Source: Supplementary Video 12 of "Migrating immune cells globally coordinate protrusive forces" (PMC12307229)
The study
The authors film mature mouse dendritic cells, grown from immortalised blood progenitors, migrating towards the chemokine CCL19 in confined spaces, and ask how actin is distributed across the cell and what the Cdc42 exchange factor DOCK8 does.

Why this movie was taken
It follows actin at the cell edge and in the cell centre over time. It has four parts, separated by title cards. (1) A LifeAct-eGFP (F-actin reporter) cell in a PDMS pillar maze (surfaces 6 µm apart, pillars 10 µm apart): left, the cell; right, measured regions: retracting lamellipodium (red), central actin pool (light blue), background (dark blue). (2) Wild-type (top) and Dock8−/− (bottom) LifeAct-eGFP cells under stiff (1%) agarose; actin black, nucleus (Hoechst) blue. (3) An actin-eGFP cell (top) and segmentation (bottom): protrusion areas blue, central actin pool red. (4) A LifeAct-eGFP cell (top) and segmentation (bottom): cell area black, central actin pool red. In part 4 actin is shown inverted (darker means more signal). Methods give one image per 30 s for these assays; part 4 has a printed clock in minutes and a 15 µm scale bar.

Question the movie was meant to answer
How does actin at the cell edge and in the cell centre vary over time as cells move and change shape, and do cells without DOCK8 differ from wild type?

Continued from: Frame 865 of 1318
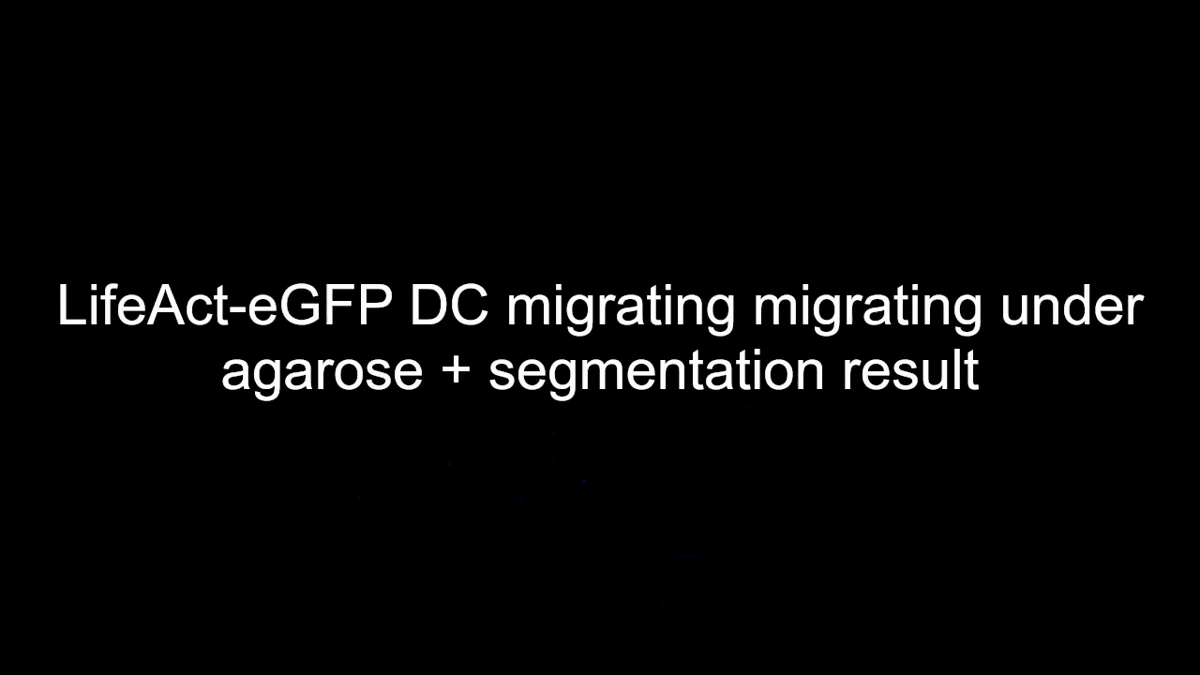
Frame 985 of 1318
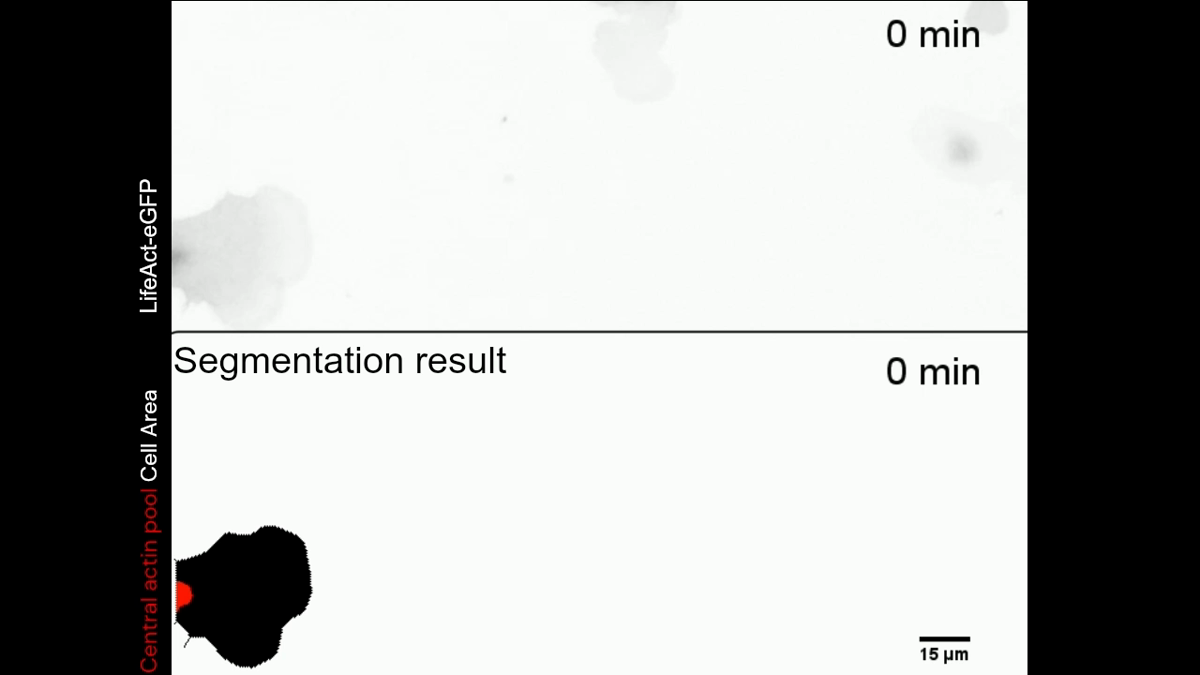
The dendritic cell enters with a broad front well ahead of a dense central pool, the arrangement already seen in the wild-type and GFP-actin cells. Its pale, lobed lamellipodium is about 40 µm across and reaches nearly 40 µm beyond the LifeAct focus. Its outer rim is paler than the area behind it, probably because the sheet is thinner there, so the leading edge is not where most F-actin accumulates. A neighbouring cell also has one central focus within a faint fringe, suggesting that the pool is common in this setting.

The rear and part of the pool still lie outside the field, so both segmented areas are underestimates, and early growth in either could simply be the cell entering. Once it is fully in view, competition predicts that the pool shrinks as the cell spreads and enlarges as it contracts. Cell area is an indirect test, because it measures spreading and not edge actin. At 0 min no dynamics can be judged.

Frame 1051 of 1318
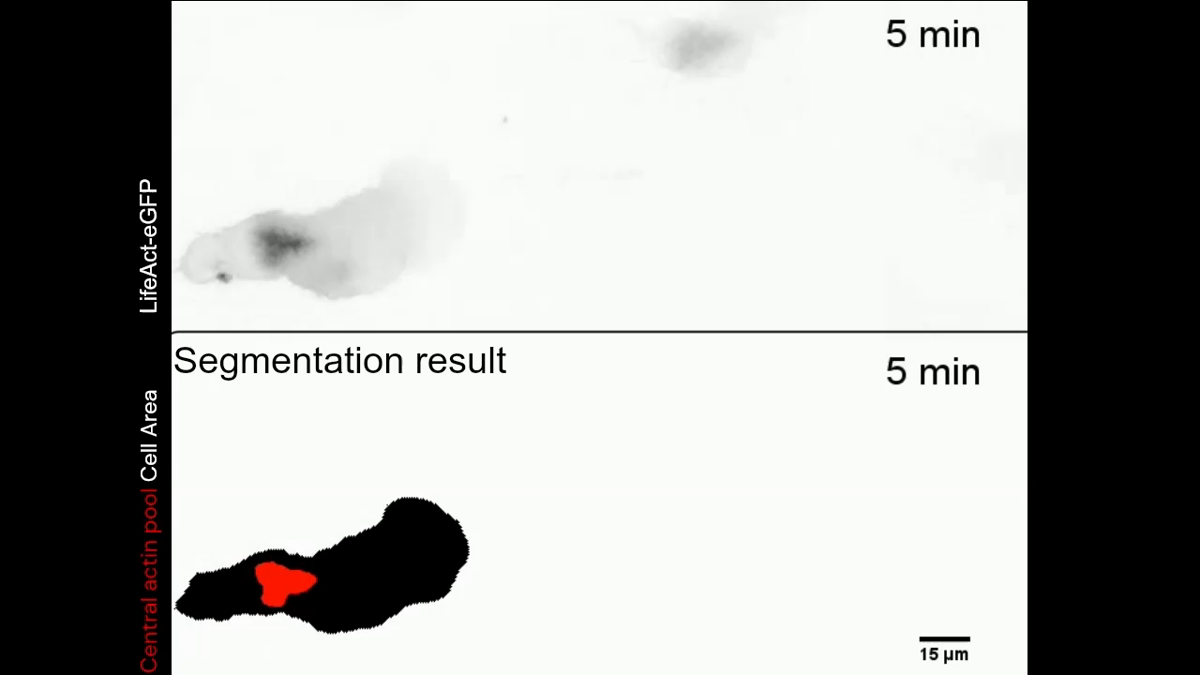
The dendritic cell advances front-first while its central actin pool follows: the front gains about 45 µm by 5 min, but the pool only about 30 µm, so the cell stretches to nearly 90 µm. The LifeAct focus darkens into a lobed, branched shape by 2 to 3 min as the broad lamellipodium narrows, and stays strong as a smaller lobe reaches toward one flank. That fits competition, but much of the early growth reflects the pool entering the field. The segmentation misses the pool at 3 min although LifeAct is plainly dense there, so that gap is not disassembly.

The pale region behind the pool is probably the nucleus, again placing actin ahead of it. A small F-actin clump trails near the rear margin, perhaps a collapsed retraction fibre.

The neighbour's two foci merge into one broad, diffuse centre as its pale sheet shrinks by 5 min. This suggests inward redistribution, although contraction and thickening could look similar.

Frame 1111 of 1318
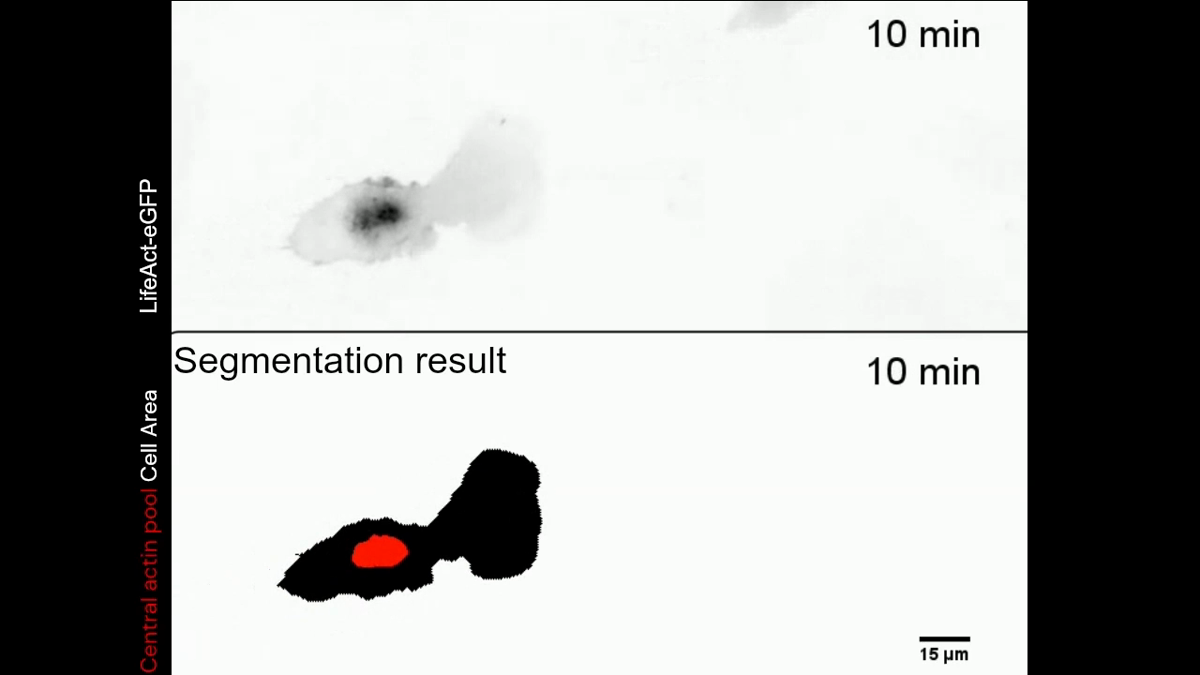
The dendritic cell's body catches up with its front, and its central actin pool condenses as the cell shortens. Pool and rear each advance about 30 µm but the front only about 20 µm, so the cell goes from nearly 90 to under 80 µm long.

The front bends toward one flank by 7 min, narrows at 8 min, then refans by 10 min beyond a neck. Meanwhile the broad bulge ahead of the pool is drawn in, leaving ragged, actin-speckled body margins. The branched LifeAct pool contracts to a compact focus by 8 min and darkens through 10 min, perhaps taking up actin from the withdrawn bulge, though myosin compaction would look similar.

The pool stays dark while the front refans, which argues against strict competition. Its segmented area is smaller than at 6 min although its signal is stronger, so area underestimates actin here; the 7 min gap is again a segmentation miss. The rear clump fades by 9 min.

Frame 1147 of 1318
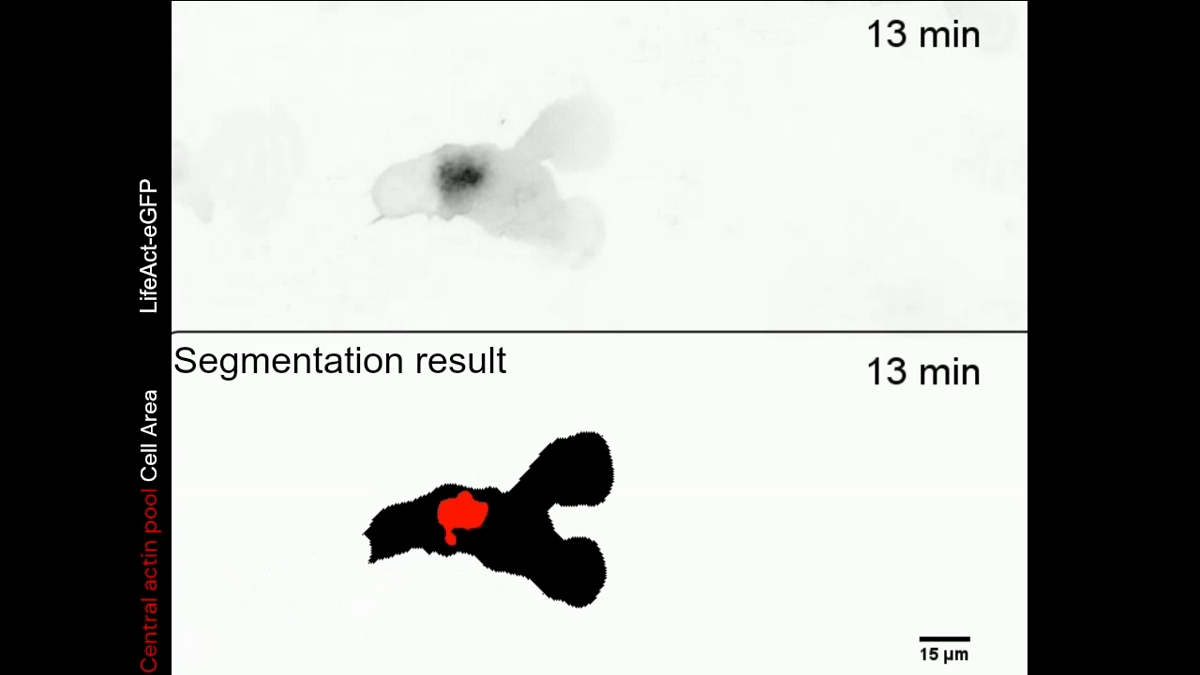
The dendritic cell splits its front into two competing lamellipodia without giving up its central actin pool. A notch opens in the leading margin by 11 min, where the middle stalls and slips back slightly while the flanks keep advancing. By 13 min a deep cleft separates two rounded, actin-pale lobes of similar size, so neither has yet won.

The LifeAct focus stays dark and travels about 25 µm with the rear (roughly 8 µm/min). Its segmented area fluctuates without a trend, and its LifeAct signal is highest at 11 to 12 min, as the fork opens. A strong pool alongside two extending lobes further weakens strict competition; the clearest inverse changes so far came with collapse of a whole front.

The narrow neck ahead of the body at 10 min is gone: the cell is about 20 µm wide where the pool now sits, with the probable nucleus as a pale oval just behind. This fits central actin opening space before the nucleus, but cytoplasm flowing forward could also widen the neck. The rear tapers to a fine tip, probably a retraction fibre.

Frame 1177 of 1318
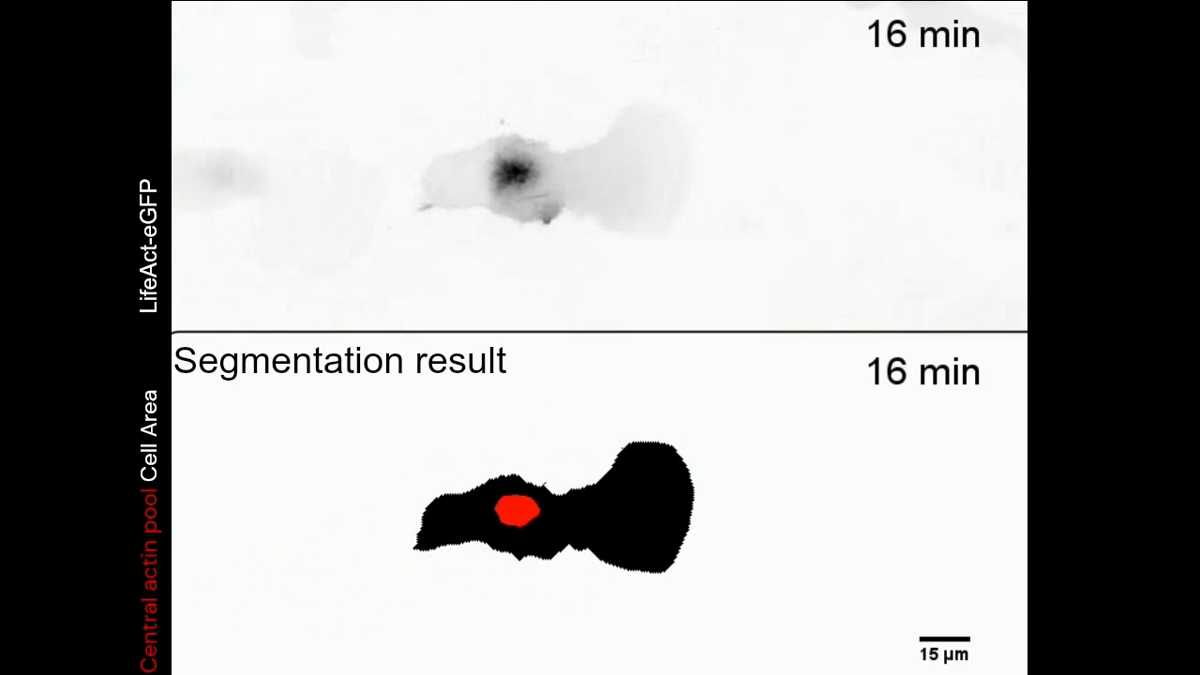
The dendritic cell resolves its fork: one lamellipodium collapses within about 2 min and the other becomes the sole front. The losing lobe turns ragged by 14 min, then folds back toward the body while F-actin clumps gather along its margin at 15 min. By 16 min only a small actin-rich knob remains on the flank. As in the maze cell's losing arm, contraction probably compacts its network, though folding and thickening would also darken it.

The winning lobe fans to nearly 40 µm wide, mostly once its rival is failing, as if freed membrane, cytoplasm or actin subunits now feed one front. The front gains about 25 µm while the pool and rear gain about 15 µm, so the cell lengthens again and a neck re-forms.

The central LifeAct focus compacts early, then stays dark and nearly constant in segmented area throughout the collapse. Unlike in the maze, it neither fades nor visibly expands, so losing one lobe can be handled locally without a central exchange.

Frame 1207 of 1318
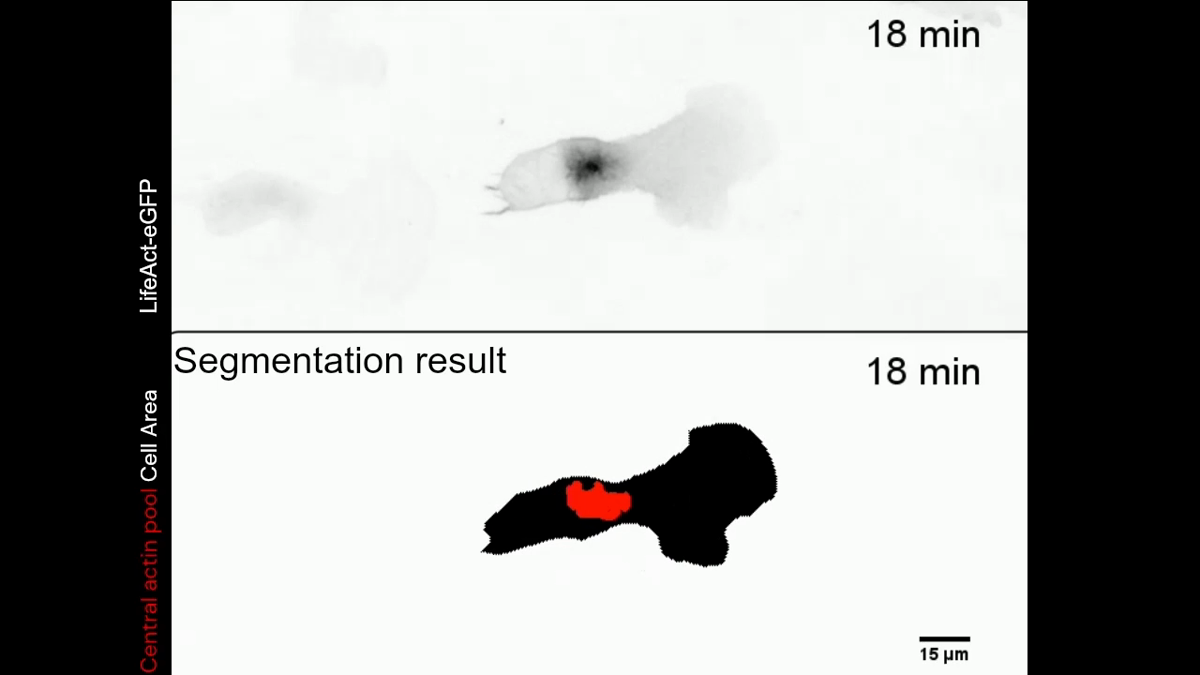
The dendritic cell finishes absorbing its failed lobe and runs on its single front, while its central actin pool loosens without gaining actin. The actin-rich knob on the flank flattens into the body within about a minute, leaving smooth sides. By 18 min the LifeAct focus extends a greyer halo toward the neck, and the segmented pool becomes about half as large again and ragged. Its dark core is slightly weaker and smaller by then, and the pool's overall LifeAct signal does not rise. The larger outline therefore reflects spreading more than new assembly, and gives no sign that the remnant's actin has accumulated at the centre.

The front stays broad as the pool loosens, again without a strict exchange, and by 18 min a notch sets off a small side lobe that may begin another fork. Front, pool and rear advance about 25, 22 and 20 µm, so the body nearly keeps pace. The probable nucleus follows as a pale oval just behind the pool, within a thin actin-lined cortex, and several spikes, probably retraction fibres, trail from the withdrawing rear.

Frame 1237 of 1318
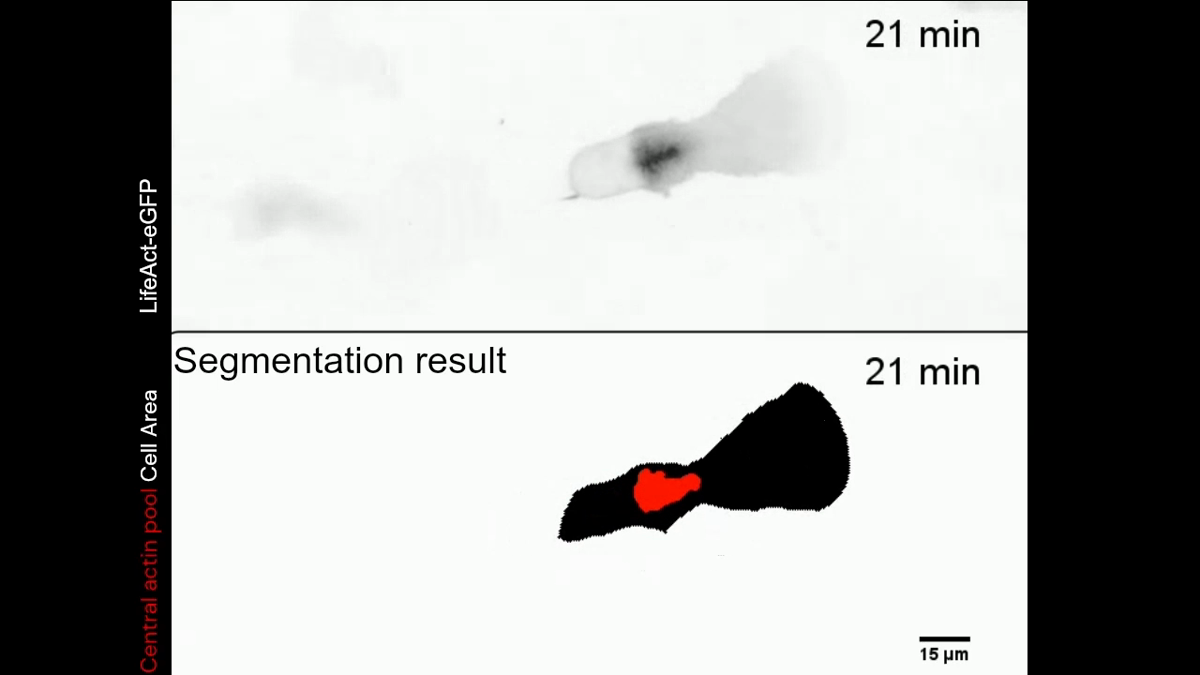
The dendritic cell abandons its side lobe before it becomes a second front, and the central actin pool rearranges without clearly growing or fading. The lobe withdraws by 19 min, briefly re-extends as a small knob around 20 min, then merges into one smooth fan nearly 40 µm wide by 21 min. Competition for membrane or branched-actin nucleators could favour the established front, but the lobe's loss alone cannot identify the cause.

The LifeAct focus becomes lobed and stays dark, with a segmented spur toward the neck and little net change in area. The pool therefore gains nothing obvious from this small retraction either, which weakens the idea that withdrawn edge actin routinely feeds the centre.

Front, pool and rear each advance about 20 µm (roughly 8 µm/min), so the cell keeps its length near 87 µm and the pool remains ahead of the probable nucleus. The rear's several spikes reduce to one, suggesting that it is releasing its retraction fibres. No gel lifting is visible.

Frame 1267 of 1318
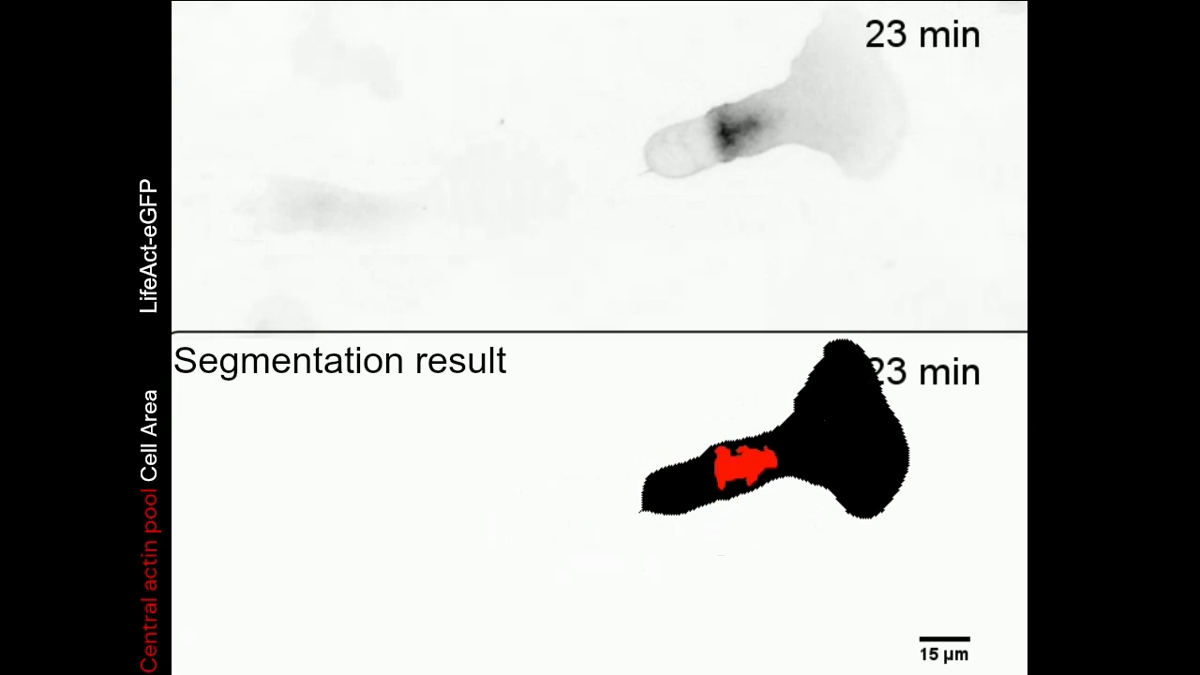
The dendritic cell's rear speeds up while its front spreads sideways, probably opening another path choice, and the central actin pool keeps its place between them. The front gains only about 17 µm, but rear and pool gain about 25 µm, with the rear moving at roughly 11 µm/min after 22 min, about a quarter faster than just before, so the cell shortens to about 80 µm. Release of the dwindling tail spike or stronger myosin contraction could explain this, and cytoplasm driven forward might help inflate the front.

The actin-pale lamellipodium pushes out lobes on both flanks, widening from nearly 40 to just over 50 µm. LifeAct stays dark, with a sharp rear border against the probable nucleus and a branched, softer side toward the neck. Its segmented area fluctuates without a sustained change, so a larger front again does not require a smaller pool.

The dim neighbour's centre fades and elongates as a very faint front seems to extend; actin redistribution is possible, but stretching or defocus would look similar.

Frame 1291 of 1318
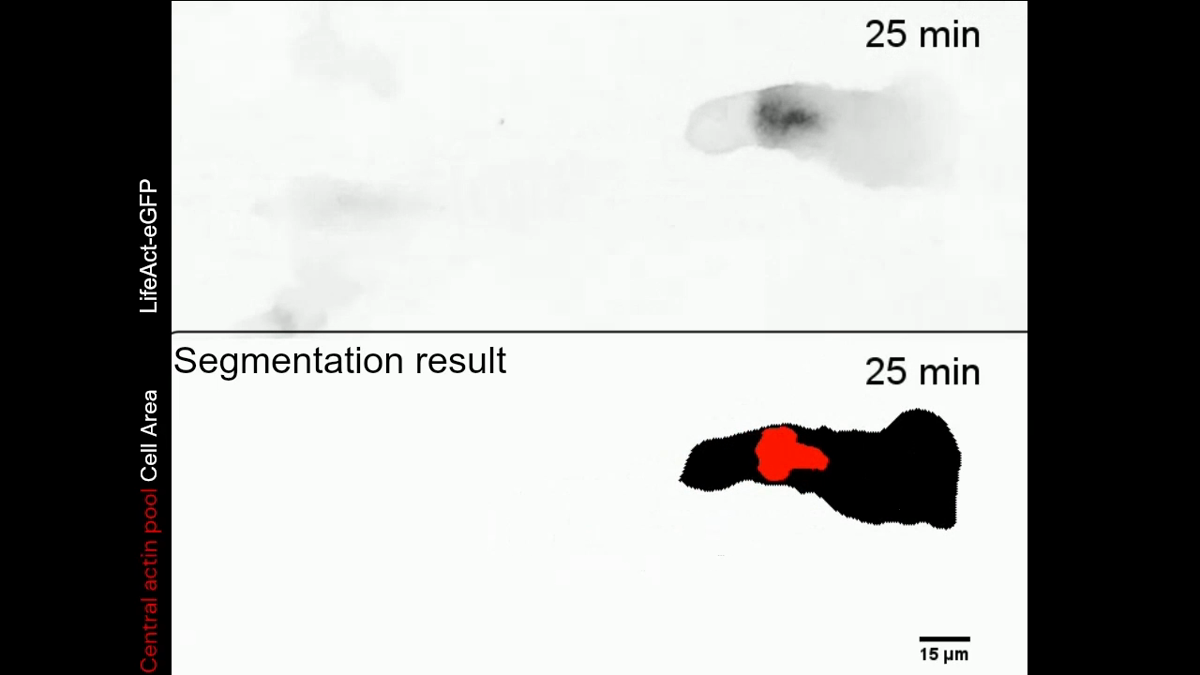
The dendritic cell settles its path choice by splitting its front and withdrawing the losing flank. A notch opens in the leading margin by 24 min. One lobe then narrows to a finger and collapses within roughly 30 to 60 s, leaving a small F-actin knob on the flank that is gone moments later. The remaining front is about 35 µm wide, down from just over 50. This repeats the earlier fork faster, and myosin contraction probably compacts the lost network again.

The central LifeAct pool broadens from a band into a rounder, granular cluster with a tongue toward the front. Its segmented area rises mostly before the collapse and then holds, so actin returning from the lost lobe cannot explain the early gain. The darkest core pales by about 15% as the outline grows, while the pool's overall LifeAct signal changes only slightly, which favours spreading over new assembly.

The front advances about 15 µm in 2 min, close to its earlier pace, but pool and rear slow, gaining only about 13 and 11 µm, and the neck fills in as cytoplasm probably moves forward. A second cell entering the field also carries a small dense focus.

